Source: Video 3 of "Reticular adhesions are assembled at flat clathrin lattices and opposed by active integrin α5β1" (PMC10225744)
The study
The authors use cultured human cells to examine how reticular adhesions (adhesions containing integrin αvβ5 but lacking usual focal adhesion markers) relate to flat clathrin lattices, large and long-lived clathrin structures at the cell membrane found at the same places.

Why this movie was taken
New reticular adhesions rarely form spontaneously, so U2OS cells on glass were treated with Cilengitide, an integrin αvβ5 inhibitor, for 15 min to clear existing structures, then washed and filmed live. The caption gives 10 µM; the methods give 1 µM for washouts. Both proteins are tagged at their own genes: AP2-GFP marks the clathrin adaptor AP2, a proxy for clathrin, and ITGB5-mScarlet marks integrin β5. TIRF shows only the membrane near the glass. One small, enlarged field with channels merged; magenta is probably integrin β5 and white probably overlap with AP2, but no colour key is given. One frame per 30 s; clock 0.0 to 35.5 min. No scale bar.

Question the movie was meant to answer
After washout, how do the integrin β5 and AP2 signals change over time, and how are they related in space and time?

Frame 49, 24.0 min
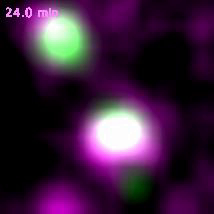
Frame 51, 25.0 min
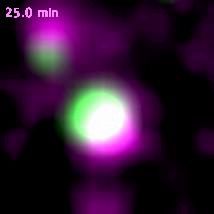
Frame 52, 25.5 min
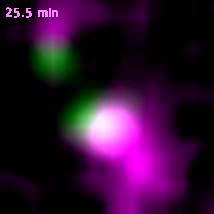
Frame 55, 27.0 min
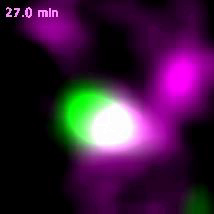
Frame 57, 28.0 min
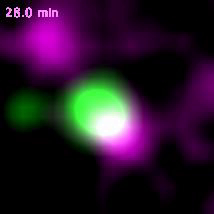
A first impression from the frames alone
The AP2-β5 offset points in opposite directions at the two sites, with both coats on the inward-facing sides. At 25.0 min β5 lies on the far side of the main coat, while at the neighbouring site β5 lies on its own far side. AP2 therefore sits toward the gap at both. A similar opposed arrangement is seen at 24.0 and 25.5. One rigid channel shift cannot give opposite offsets so close together in one frame, so this is an internal control that the notes did not use. It supports real segregation of coat and integrin. The inward-facing arrangement suggests a shared cue between the sites, such as membrane shape, tension or an adhesion axis. Two sites in a few frames could match by chance, and either protein could move between sequential exposures.

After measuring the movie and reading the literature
Clathrin sits off-centre on two neighbouring integrin patches
In one movie, for two to four consecutive frames, two neighbouring integrin patches carry their clathrin coats on the sides facing each other; a simple camera misalignment cannot explain this, but it is brief, no more frequent than chance, and probably reflects a coat shifting over a fixed patch.

The test the shared-cue idea most needs came out against it. Giving the neighbour's offsets a random common rotation yields four or more opposed frames of eleven more than half the time (P 0.57), and the two sites' offsets are uncorrelated (0.03). Registration with beads, simultaneous exposure and many pairs would be needed for a stronger test and are not available.

What is seen is narrower than the first reader wrote. There is one pair of sites and eleven frames with both coats. With windows that follow the β5 blob, β5 lies outward of AP2 at both sites in 4 of 11 frames, 24.0-25.5 min. With fixed windows only 2 of 11 hold, at 25.0 and 25.5 min; at 24.0-24.5 min the main offset is close to zero. In those two frames the opposite offsets cannot come from one rigid channel shift. In three other frames both offsets point the same way, and in one the main offset reverses.

The main coat's β5 pointed away from the neighbour's position in about 35 of 37 frames before any neighbour coat appeared, and in 9 of 9 just after it went, so its direction does not need the neighbour's coat. At the neighbour, AP2 position varies two to three times as much as β5 position, and at the clearest moments AP2 is a small dim spot lying mostly beside β5 at 25.5 min. I infer a moved or replaced coat on a nearly fixed integrin patch; frames 30 s apart cannot separate the two. By the end β5 fills the gap.

Video 4 offers a clearer case, again one pair. Two coats sit mid-strand with β5 arms running opposite ways. The offset difference between coats, in which rigid shifts cancel, is outward in 21 of 21 early frames, 2.11 px against 0.25 px in a blurred-AP2 control; both coats are individually outward in 20 of 21 early but 5 of 11 later frames. A local mirroring control lowered the count but did not reverse the sign, so the evidence supports partial separation of coat and integrin, not an ordered axis.

The source paper pictures this layout in Fig. S3C, draws lattices off-centre in Fig. 5C and states that lattice-free areas of larger adhesions are common. It reports no offset vectors in the parts read. PMC10920918 likewise shows β5 networks beyond punctate clathrin. What remains new is a small measurement on two pairs; cause and generality are untested.

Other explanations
1. Cue shared between sites, about 6%. For: opposed frames are consecutive; Video 4 also opposed. Against: chance test P 0.57, correlation 0.03, main direction predates the neighbour coat, gap fills later.
2. One rigid channel shift: excluded as the sole cause at frames 51-52 (both methods) and in Video 4 early frames; at 49-50 the main offset depends on the window. A constant part remains possible.
3. Motion between exposures (100 ms AP2, 300 ms β5), about 10%. For: AP2 shifts about 9 px (SD) per 30 s; acquisition order not stated. Against: needs opposite jumps within one exposure pair. Cannot be tested here.
4. Processing, clipping, label or crop effects, about 14%. For: a check shows window dependence; neighbour β5 is cropped. Against: frames 51-52 hold with both methods and by eye.

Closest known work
Nearest: PMC10225744 (source, opened). Same: coat covering part of a β5 adhesion, β5 growing away from it, pictured in Fig. S3C for two adjacent coats. Left as new: only the measured offset vectors for one pair in each of two movies.
PMC10920918 (opened, passages): αVβ5 networks overlap clathrin/AP2 only in puncta; C2C12 cells, no directional analysis in passages read.
PMC6148028 (opened, passages): αvβ5 enriched at plaques and required for them; no sub-plaque offset in passages read.
PMC8850434 (opened, passages): β5 captured at flat lattices; no pair orientation in passages read.
PMC9234671 and PMC5511353: not opened, search openings only; neither mentions orientation.

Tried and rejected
Shared cue: tested by correlation, circular shift (3-4 opposed frames at every shift) and random rotation (P 0.57); no support. Rigid shift as sole cause: rejected at frames 51-52 and in Video 4 early frames. My first claim that all four frames 49-52 are robust was withdrawn: fixed windows keep only 51-52. Dependence of the main offset on the neighbour coat: none seen. Video 4 Voronoi sign count: weak on its own (blur control 17 of 32), so repeated without Voronoi. Duplicate frames: none. Native pixel grid: 8 and 4 px periods could be compression, so no resolution claim. Not possible here: bead registration, simultaneous exposure, more pairs.

